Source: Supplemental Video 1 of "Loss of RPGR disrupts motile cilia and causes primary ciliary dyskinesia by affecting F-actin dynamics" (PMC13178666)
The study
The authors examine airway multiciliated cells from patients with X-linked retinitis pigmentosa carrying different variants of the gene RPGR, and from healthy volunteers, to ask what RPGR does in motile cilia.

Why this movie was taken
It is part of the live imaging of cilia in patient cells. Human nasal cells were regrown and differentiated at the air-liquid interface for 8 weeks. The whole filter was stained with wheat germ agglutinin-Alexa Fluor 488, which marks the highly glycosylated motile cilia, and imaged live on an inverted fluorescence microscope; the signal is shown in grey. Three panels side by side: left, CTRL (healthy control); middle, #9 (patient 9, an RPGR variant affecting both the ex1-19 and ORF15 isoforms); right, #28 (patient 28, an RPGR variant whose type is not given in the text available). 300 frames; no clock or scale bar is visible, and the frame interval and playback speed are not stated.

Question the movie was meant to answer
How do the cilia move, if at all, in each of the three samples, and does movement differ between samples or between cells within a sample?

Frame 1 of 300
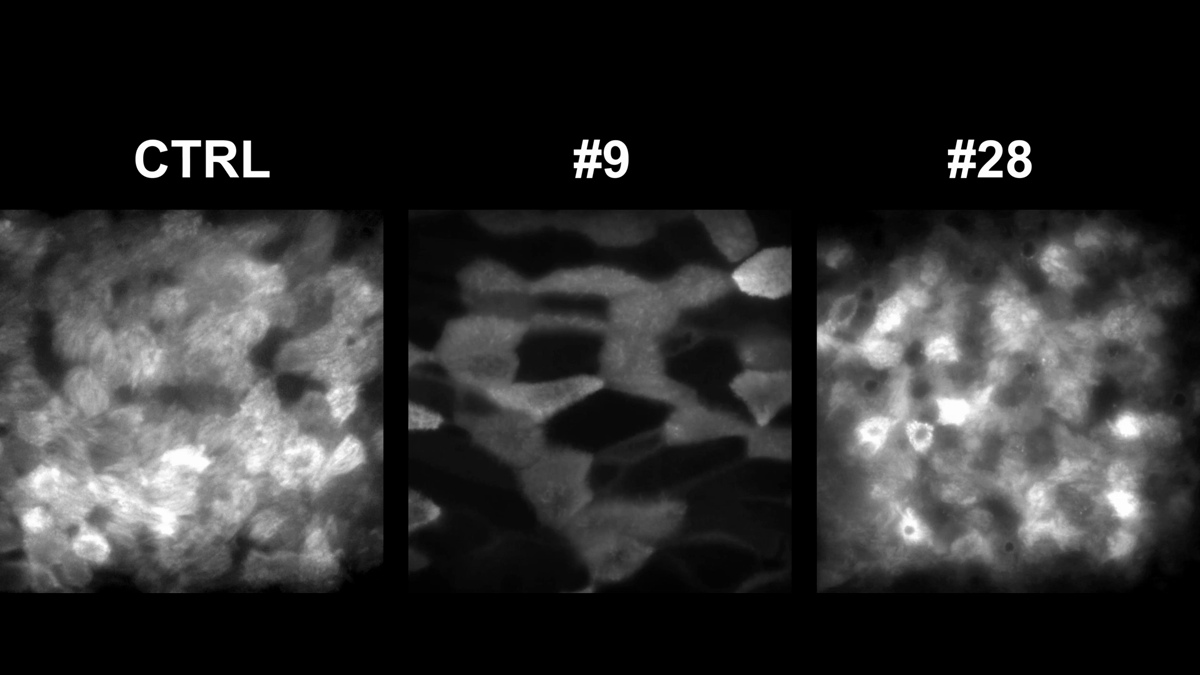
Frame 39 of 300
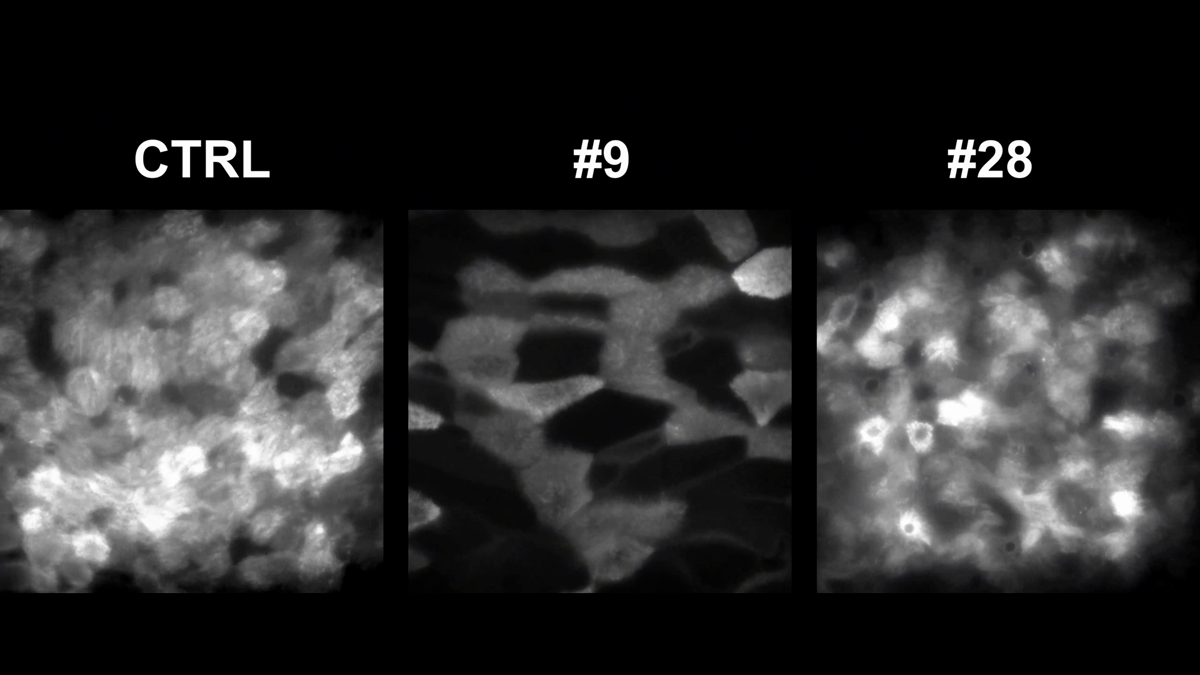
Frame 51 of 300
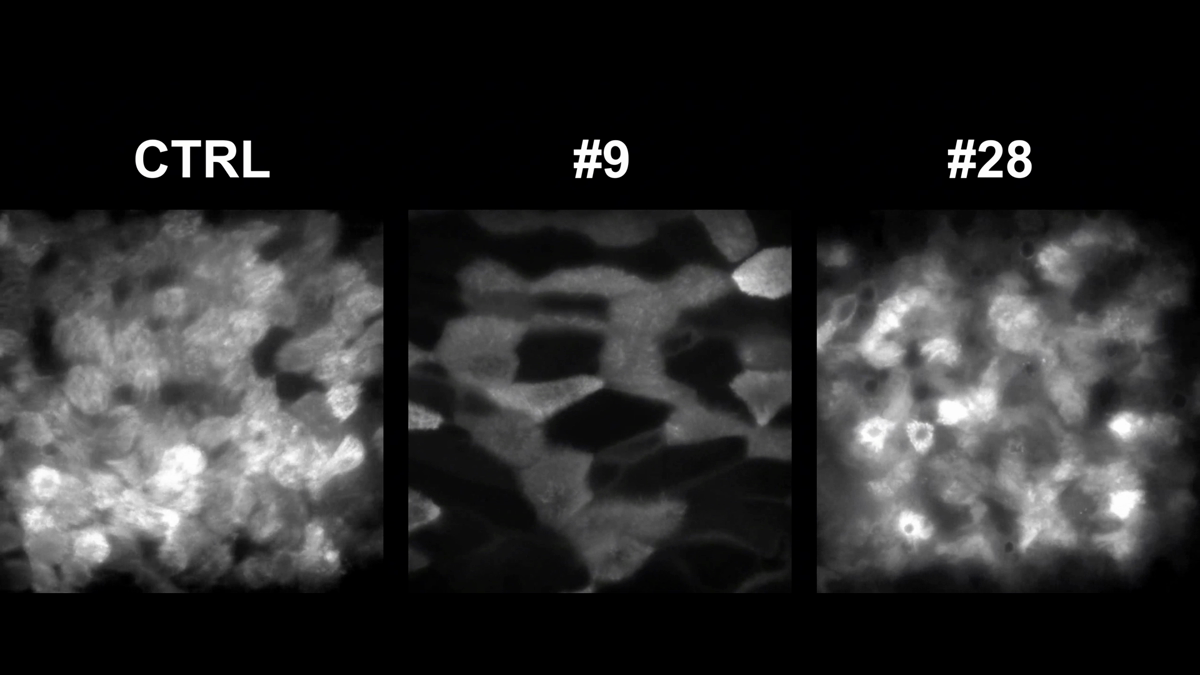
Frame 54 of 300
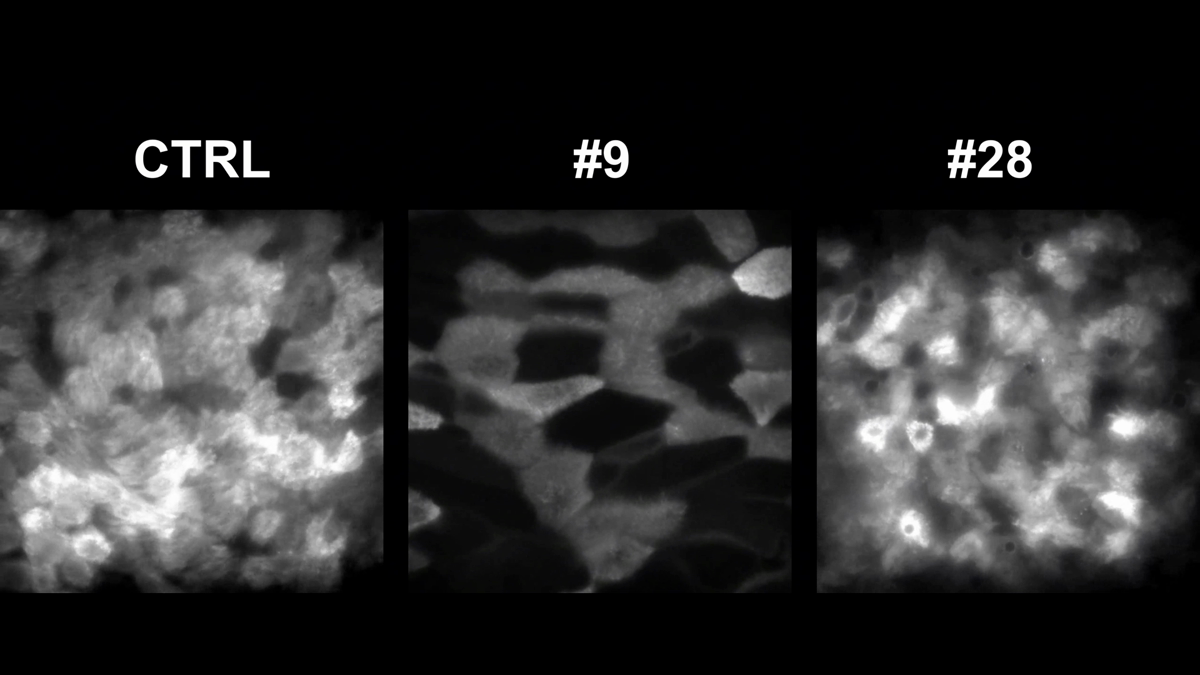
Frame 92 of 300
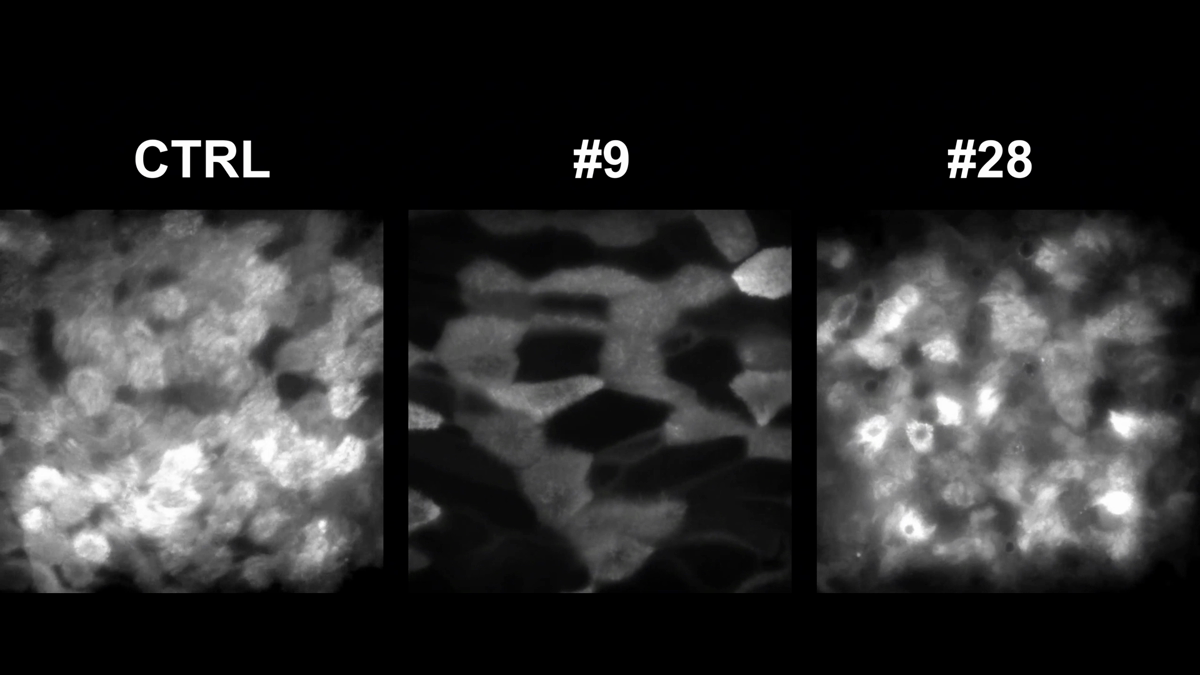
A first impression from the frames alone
Motionless hair-like fringe without even passive flutter. Seen: the fringe on labelled cells keeps its pattern from the first frame to the last, and in the lower cell it is conspicuous along one border. Inference: if these are cilia, they show no residual twitch or visible passive sway, which fits rigid, short or tethered axonemes. Projection over a neighbour would favour cilia over short microvilli, but there is no scale bar. This fringe decides whether the panel shows immotile cilia or absent cilia.

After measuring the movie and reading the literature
Still surface fringe on patient 9 airway cells
The hair-like fringe on patient 9's airway cells shows no beat in this movie, as the paper already reports for this patient, but the movie cannot show that the hairs are unusually stiff.

Tests that cannot be run come first. These living cells carry no tubulin label, and nothing in the movie measures stiffness. It is one field from one patient, heavily compressed.

What is seen: patient 9's labelled cells have a fine, hair-like surface, clearest where a lower cell overhangs a dark neighbour. It does not visibly move. None of 305 tiles passes a fluctuation threshold passed by 98-99% of tiles in patient 28 and control, and none of 8 borders has a beat-like spectral peak. Frame-to-frame texture is kept and kymographs are straight. One of three RPGR-knockout panels in Supplemental Video 2 is equally still; another is partly still, a third moves, and the knockout in Video 4 shows a shared 4 Hz rhythm.

Some results cut the other way. One weakly active tile sits about where the paper's frequency map has its densest patch, one border has a small 3.3 Hz bump, and the fringe fluctuates more than my motionless synthetic. None looks like a beat, but small restricted beating remains possible.

The step from "no flutter" to rigid or tethered axonemes fails. When I made the fringe sway artificially and re-encoded it, movements under 0.14-0.54 um were lost, depending on compression. Thermal sway of a 2-4 um cilium should be about 4-17 nm (estimate), and no beating neighbour was detected to push it. Even ordinary passive cilia would look still.

Are the hairs cilia? Probably, for the overhanging fringe. Its edge ramps over about 4.6 um against 1.9-2.5 um at bare borders, though single tips stand out by only 0.8-1.6 um. The paper's patient 9 cilia are about 2-2.5 um, and its Fig 6J shows tubulin-positive hairs projecting over a bare neighbour on this patient's cells. Fig 8A is less reassuring: two tubulin-positive cells among many bare ones, while the lectin covers 39-52% of this field. Some of the coat could be microvilli; I put this at about one in five.

The paper already reports short, sparse, mostly static or restricted cilia for patient 9 and maps this field. It also finds dynein-arm and central-pair markers largely normal in this patient, so lost arms are not favoured. Stiff, immotile, short cilia in another RPGR patient are also in print. What remains is a detection limit and a modest question about lectin-only scoring, which a tubulin probe on the same living cells would answer.

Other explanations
1. Microvilli or glycocalyx of cells without axonemes: about 20% for the lower fringe; perhaps 30% for a substantial part of the rest of the coat. For: WGA binds many membrane glycoconjugates (established); Fig 8A has few tubulin-positive cells; tips resolve only 0.8-1.6 um. Against: Fig 6J, where tubulin covers most cells shown; 4.6 um ramp. Needed test: WGA plus tubulin on the same cells; cannot be run here.
2. Restricted beating below the limit: not excluded, perhaps 25% for some cells. For: Fig 8G scores roughly 40% of patient 9 cells as restricted; Fig 2B gives this field scattered low-frequency pixels; one active tile coincides with the densest patch. Against: no beat-like peak; the paper takes the largest FFT value for each pixel, so noise can also receive a frequency. Needed test: raw data.
3. Stiff or tethered axonemes: about 15% that this matters here, and not testable. For: the paper's persistent apical F-actin in patient cells and KO (Fig 6). Against: no force or stiffness data.
4. Dynein-arm loss: disfavoured. Supplemental Fig 8 finds normal DNAH5 and SPEF2 in all scored case 9 cells and DNALI1 in nearly all.
5. Frozen frames: rejected; no frame pair is identical.
6. Contact with the coverslip alone: unlikely; by the stated protocol other samples were mounted alike, and the CTRL and #28 panels move.

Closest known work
PMC13178666 (source, opened): nearest. Same patient and field; reports static, short, sparse cilia and shows tubulin-positive cilia in patient 9. What is left: a count that no tile beats, and a detection limit.
PMC10968961 (opened, passages): RPGR missense proband with stiff and immotile, short, sparse cilia. Differs: nasal brushings, near-normal beat frequency in moving cells, no WGA.
PMC10850321 (opened, passages): RPGR frameshift family with short cilia, more aciliary epithelium, normal TEM. Differs: cilia beat, uncoordinated.
PMC7468155 (opened, passages): WGA live imaging of human airway cilia; same label; my word search found no microvillus control.

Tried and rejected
Drift: under 0.1 px. Frozen frames: none. Bleaching: mean 38.2 to 37.9. Highest absolute variance at the bright upper-right cell: also on a hairless edge, so brightness noise or codec. Local patch displacement up to 1.9 px SD: largest at a control junction, so not used as motion. Active tile at x 700, y 436 and the top-left border: weak, no beat-like peak, kept as open caveats. Synthetic sway: recovered only at 0.5-2 px; the still synthetic is quieter than the real file. My first draft leaned more on microvilli; Fig 6J lowered that.

